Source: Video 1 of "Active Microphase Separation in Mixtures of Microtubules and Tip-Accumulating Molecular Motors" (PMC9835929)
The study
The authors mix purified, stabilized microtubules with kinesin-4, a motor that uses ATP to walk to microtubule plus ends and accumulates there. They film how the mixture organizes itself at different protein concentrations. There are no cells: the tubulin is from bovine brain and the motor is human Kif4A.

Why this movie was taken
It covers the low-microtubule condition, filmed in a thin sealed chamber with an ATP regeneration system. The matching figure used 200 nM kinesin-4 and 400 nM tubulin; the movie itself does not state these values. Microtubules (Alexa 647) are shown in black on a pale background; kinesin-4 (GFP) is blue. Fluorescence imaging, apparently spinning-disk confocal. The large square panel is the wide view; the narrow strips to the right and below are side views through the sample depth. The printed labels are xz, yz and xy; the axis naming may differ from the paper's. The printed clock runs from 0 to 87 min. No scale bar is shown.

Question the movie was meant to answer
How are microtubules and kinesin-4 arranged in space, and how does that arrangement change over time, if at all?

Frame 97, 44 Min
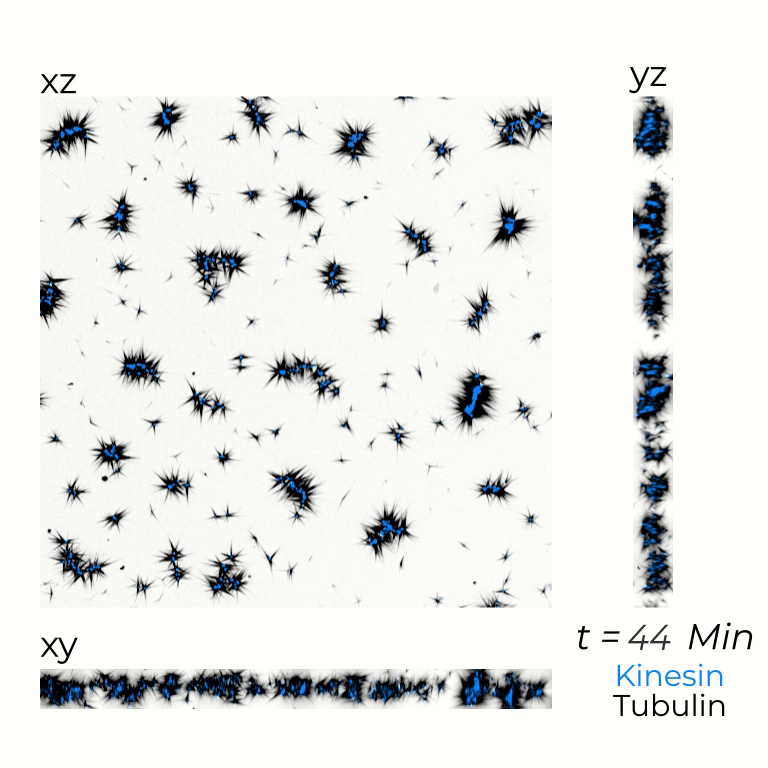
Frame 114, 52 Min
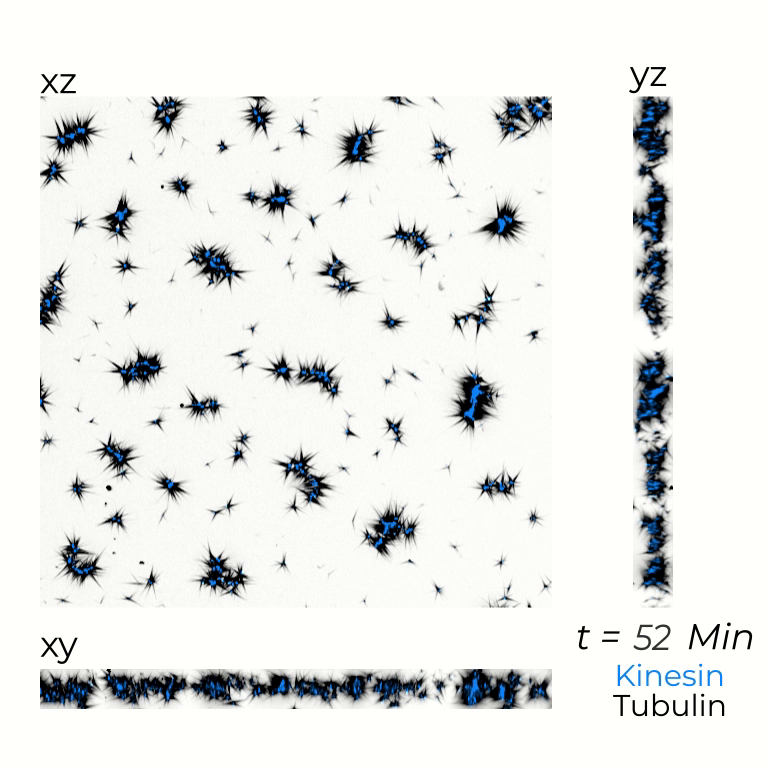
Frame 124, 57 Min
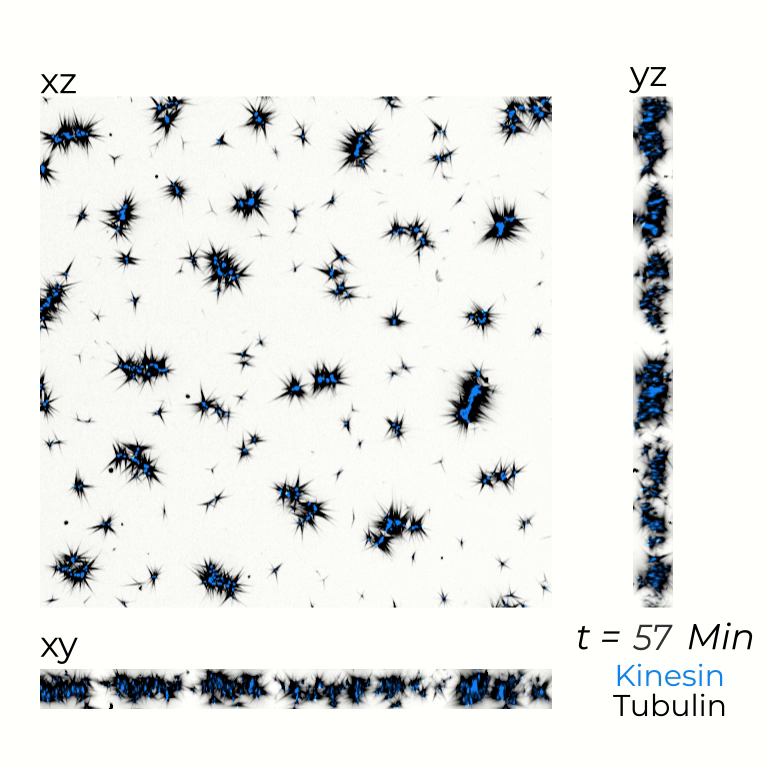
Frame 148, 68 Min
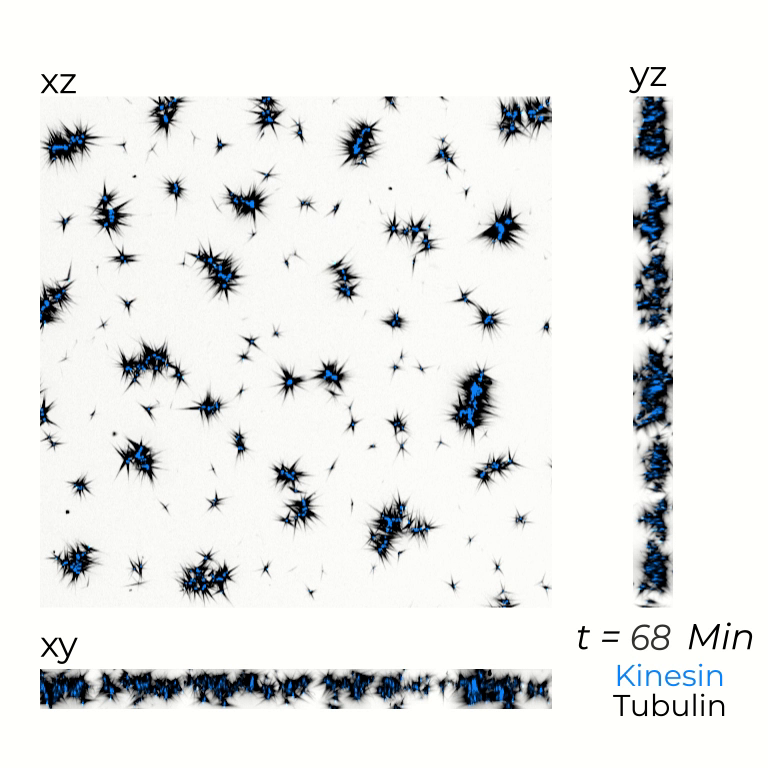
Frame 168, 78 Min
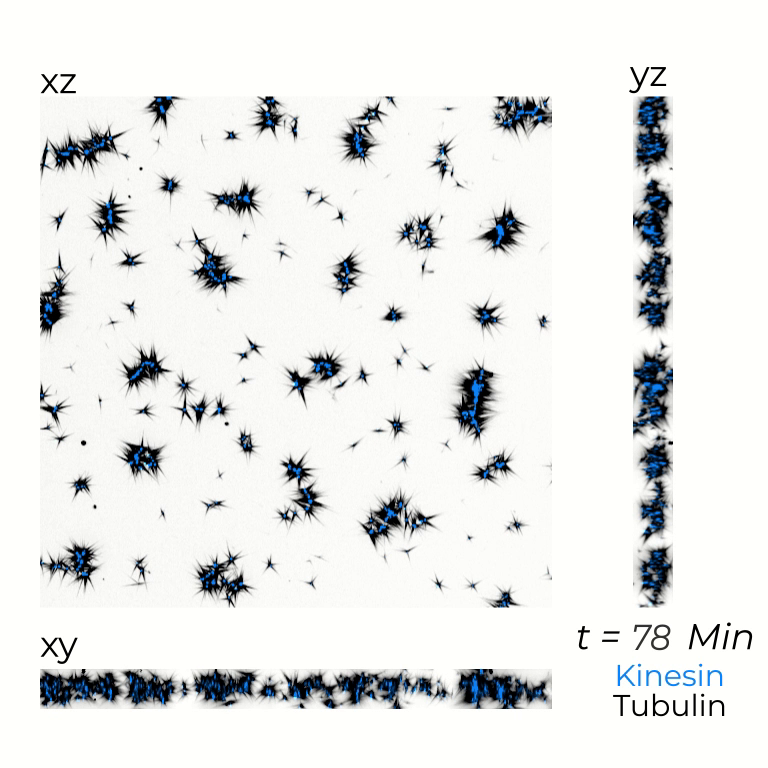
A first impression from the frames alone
The kinesin-4 strip of the largest aster keeps lengthening although no large partner is seen joining late on. Seen: the core goes from one dominant spot (frame 32) to two lobes (43-84) to a continuous strip (by 97). The strip then grows clearly longer between about frames 124 and 161 and stays long to the end. One small aster joins its flank near frame 102. After that the surroundings are almost empty and no sizeable capture is visible. Inference: an already gathered plus-end pool may be spreading from a compact core into a layer, which is a shape relaxation, not growth by merging. That would mean the rounded aster is a metastable state and a sheet-like core is preferred, even in a dilute mixture. Alternatives are a disc that slowly turns edge-on, material arriving from above or below, or unseen intake of small stars.

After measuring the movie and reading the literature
Merged aster's motor core stretches into a strip
The motor-rich centre of the largest microtubule star keeps stretching into a strip for over an hour, largely without visibly swallowing neighbours, which fits the elongation by merging and internal rearrangement that the paper already reports.

What could not be tested comes first: whether the aster keeps its material while it stretches. Both channels are clipped and projected, so only the raw 3D stack could decide.

In this mixture kinesin-4 gathers microtubule plus ends, so each star has a blue motor core with microtubules pointing out. The first reader saw the core of the largest star keep lengthening although little joined it.

The lengthening is real in this one aster: 16 pixels at frame 33, 41 at 97 and 61 at 188, the same at four thresholds. It starts near frame 36. The capture record was incomplete: besides the small star on the left near 102, two or three stars join on the right at 98-122. No other sizeable capture was seen, by eye or by a neighbour count, although that count misses stars already touching the halo.

Frames 33-66 are the cleanest test. Length nearly doubles, the strip thins from about 10 to 6 pixels, and area and darkness rise only 15-19%, with no neighbour in any of the 12 frames sampled from 30 to 63. Kinesin also spreads in depth. Growing in two dimensions while thinning in the third resembles a clump becoming an upright sheet and argues against a disc turning edge-on. But the 'single spot' of frame 32 is already two lobes at different depths, left by mergers, so this is partly two cores moving apart.

Later evidence goes against pure spreading. From 97 to 188 blue area grows more than length, and from 124 to 188 darkness rises 19% with no capture seen. The core reaches the edges of the imaged depth, so outside supply is possible. The rest of the field gains kinesin-bright area too, only 8% in that late window but 42% at 33-66.

Across the field 9 of 12 asters followed to the end lengthened and 3 shortened. The upper-right aster is weak support: it seems to take in one small star, and part of its length is satellite cores.

The paper already reports the core of this: asters merge and rearrange internally into wormlike structures, citing this movie, with aspect ratio rising twofold at constant mean volume, and it says asters can merge into bilayer sheets. Searches found nothing closer; two related papers were opened. What is left is a single-object time course. That a rounded aster is metastable, or a sheet preferred, is untested.

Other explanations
1. Growth by capture (about 15% as main cause; contributes at 98-122). For: at least two captures. Against: length also rises at 33-66 and 124-188 with none seen.
2. Supply from outside the imaged depth, or motors from solution (about 25%). For: core fills the imaged depth; darkness +19% and blue +36% at 124-188; kinesin-bright area in the rest of the field also rises (1807->2563 px at 33-66, 3004->3250 at 124-188); the paper reports continual motor accumulation and, in tall chambers, sedimentation. Against: the rest of the field rises only 8% at 124-188, so general recruitment alone is not enough then; depth distribution is steady after about 84. Supply from outside the slab remains open.
3. Rigid disc turning edge-on (under 5%). For: lobes tilted in depth. Against: rotation should trade depth for face length; both grow at 28-72, and depth spread then holds while length grows by over half.
4. Display scaling or bleaching (under 5%). Against: same length at four thresholds; 3 of 12 asters shorten under the same display.

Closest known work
PMC9835929 (source, opened): same system and movie; population elongation at constant mean volume, by merging plus internal rearrangement. Left over: only the time course of one aster between captures.
PMC10014072 (opened, passages): light-induced asters of kinesin-1, -5 and -14 and light-driven merging; passages found treat steady-state asters, no spontaneous lengthening.
PMC9388136 (opened, passages): KIF11/HSET asters versus nematic networks; no aster-to-strip relaxation in the passages.
PMC10367440, PMC6616649, PMC6200392 (abstracts only): PRC1/MAP65 condensate asters, PRC1/KIF4A midzone bundles, PRC1/Kif4A end-tags; related proteins, different structures.

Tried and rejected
Rigid disc rotation: length and depth spread both rise at 28-72. A narrow side window suggested late loss of depth signal; over the whole aster yz rises (352->502 from 96 to 184) and xz falls modestly (299->251), so it is not used. The upper-right aster was first taken as an isolated replicate (12->35 px, frames 84-188): a small star below it at 84 appears to join by about 92-100, and late length includes satellite cores, so it is only weak support. Body-area jumps as a capture flag: the main aster shows no jump over 20% despite its known captures, so the flag is insensitive and was dropped.

